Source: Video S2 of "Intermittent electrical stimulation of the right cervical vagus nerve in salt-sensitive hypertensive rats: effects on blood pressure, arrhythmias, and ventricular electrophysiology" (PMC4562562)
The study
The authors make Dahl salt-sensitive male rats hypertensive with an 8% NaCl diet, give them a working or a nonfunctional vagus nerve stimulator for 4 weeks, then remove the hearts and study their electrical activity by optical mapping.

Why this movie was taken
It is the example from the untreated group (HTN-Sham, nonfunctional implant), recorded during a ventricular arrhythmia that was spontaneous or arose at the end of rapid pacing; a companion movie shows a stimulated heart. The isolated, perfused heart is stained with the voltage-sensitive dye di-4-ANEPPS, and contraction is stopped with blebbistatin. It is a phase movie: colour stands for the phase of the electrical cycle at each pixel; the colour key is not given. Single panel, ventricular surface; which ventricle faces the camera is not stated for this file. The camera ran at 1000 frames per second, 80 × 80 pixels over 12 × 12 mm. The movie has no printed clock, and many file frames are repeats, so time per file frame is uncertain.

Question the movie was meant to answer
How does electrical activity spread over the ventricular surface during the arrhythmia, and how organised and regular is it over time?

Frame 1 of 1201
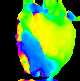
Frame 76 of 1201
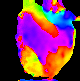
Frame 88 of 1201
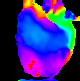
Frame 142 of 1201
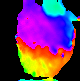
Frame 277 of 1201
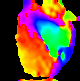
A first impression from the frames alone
The end of the movie joins smoothly onto its beginning, suggesting circular phase processing. Frame 1201 and frame 1 match in detail: the same broad territory, oblique lagging band, islands on the flank margin, and out-of-phase spots between the vessel stumps and on the appendage. The broad territory differs by a small forward step, as if frame 1 followed 1201. An arrhythmia is unlikely to return to this whole pattern, noise included, exactly at the recording end. Fourier-based filtering or Hilbert phase treats a recording as a loop and would do this. The notes distrust the ends but did not see the loop. The opening and closing oblique band and flank-margin islands are then not independent observations, which weakens part of the evidence for a fixed line.

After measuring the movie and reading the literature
Phase calculation stitches the movie's end to start
In one of the paper's two movies, the first and last frames resemble each other most probably because the calculation that turned voltage into colour treated the recording as a closed loop, so these frames should not be read as the heart returning to its starting state.

What cannot be tested comes first: the raw voltage and the phase code are not available, and the only other movie does not show the effect (0 of 1). The cause below is therefore inferred from colours in one movie.

A fibrillating ventricle has no reason to return to its starting pattern when the recording stops. Yet in this movie the last frame resembles the first: the same broad territory, oblique band and vessel-stump spots. As a whole the resemblance is strong but not unique; 0.7% of widely separated interior pairs match as well.

Splitting the phase tells more. The in-phase part, which follows the signal itself, matches weakly (r = 0.25). The quadrature part, which a Hilbert transform computes, matches at r = 0.965, above all 70,876 far pairs (maximum 0.902). A real return would not be expected to respect that division.

A Fourier-type Hilbert transform would. It builds the quadrature part as if the last sample were followed by the first, and the jump between them puts a spike of the same sign at both ends. The predicted sign holds in 95% of 2,655 pixels with a clear jump, and the last step is the largest of 400. Simulations from the movie's own phases give the full signature in 6-9 of 120 plain Hilbert runs and in 0 of 120 runs of true phase. It is thus possible, though uncommon, under the explanation.

Which filter preceded the transform cannot be told. Narrow circular band-pass fails (0 of 360), but wide circular filters and zero-phase filters do as well as none. The reader's general idea, circular processing, is probably right; its Fourier-filter version holds only for wide filters, and the join is not smooth, since the closing step is twice normal. Some details fit poorly: frame 1201 is not generally pulled toward the quadrature axis, and the sign-of-jump correlation barely exceeds chance pairs (0.77 against 0.74).

The companion movie is abnormal only at its start. A record cropped at its end would look so, but its long backward run is not explained.

The consequence is modest. The match is background by the third pair of frames inward, and the exact frame-1 line never recurs inside. The first and closing frames should not count as two sightings of a fixed line. The paper's printed snapshot looks like interior frame 298, and its frequency map comes from spectra, so neither depends on the end frames. The paper names no phase method. The end distortion itself is well described elsewhere. This is an ordinary processing artefact.

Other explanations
(1) Narrow circular Fourier band-pass (upper cut-off 2-3 times the dominant frequency), then Hilbert: about 0.03. It makes the ends match, but the cosine part too (0.86-0.92 against 0.25 observed) and the last step near normal. Strict signature 0 of 360 runs and 0 of 120.
(2) Wide or high-pass circular filtering, then Hilbert: NOT excluded. Strict signature 7, 7, 5 and 9 of 120 in four settings, as often as plain Hilbert. It belongs to the same circular family and is counted in the main explanation.
(3) Non-circular zero-phase filter, then Hilbert: not excluded either. 0, 2, 5 and 12 of 120 in four settings. Only the narrow setting fails. The loop still comes from the Hilbert step, so this too is in the main family. My earlier statement that only plain Hilbert gives the signature was wrong.
(4) The arrhythmia really returned to its starting state: about 0.08. For: overall R this high occurs in 0.7% of far pairs. Against: sine match above all 70,876 far pairs, cosine part unmatched, match gone by the third pair inward; true-phase simulation 0 of 120.
(5) Fixed structure, spliced or repeated frames: about 0.02. No identical consecutive frames; the frame-1 steep line does not recur inside.
(6) Time-delay embedding: about 0.02; no end match in simulation (sine r -0.01 [-0.48, 0.52]).

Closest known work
Nearest: PMC7806740 (opened). It explains that Hilbert phase is distorted at the ends of a finite signal because the discrete Fourier transform treats it as repeating and meets a jump between end and beginning; endpoint phase errors reach 179 degrees. Same mechanism. Different: tremor, single signals, no map. Left as new: only the use of a split match (quadrature shared, in-phase not) between first and last frames of a published colour movie as a sign of the method.
Others: PMC8433321 (opened), boundary effects of the finite-length Hilbert transform, not cardiac. PMC9901579 (passages), Hilbert phase of mean-subtracted cardiac optical signals. PMC5362653 (passages) and PMC7386053 (passages), cardiac Hilbert phase; no end-effect warning in the passages read. PMC9981592 (passages), Hilbert phase error in general. PMC3423134, an optical mapping guide, could not be opened, so a warning there is possible.

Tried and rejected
- Hue as a full circle: replaced by rescaled phase. The overall match then became less unusual.
- 'Only plain Hilbert gives the signature' and 'Fourier filtering is disfavoured': tested with a filter sweep and withdrawn. Only narrow circular band-pass is rejected.
- Loop in S1: not found. An end-cropped Hilbert record fits S1's start-only distortion (67 of 120 runs, against 3 of 120 uncropped and 2 of 120 true phase), but the backward run of 5 steps was not reached in 200 uncropped simulations, so S1's start remains only partly explained.
- Recurrence of the exact frame-1 steep-phase line: overlap 0.11 inside the movie, as for displaced lines (0.11-0.13); 0 of 371 interior frames above 0.45. Mean gradient maps of edge and interior frames are uncorrelated (-0.08). This does not test other oblique lines.
- A check printed nothing and was rerun smaller as a check. Simulations used unit-amplitude waveforms built from phases that had themselves been processed, a limit on all of them.
- Time per file frame not established; distances from the ends are in kept frames.

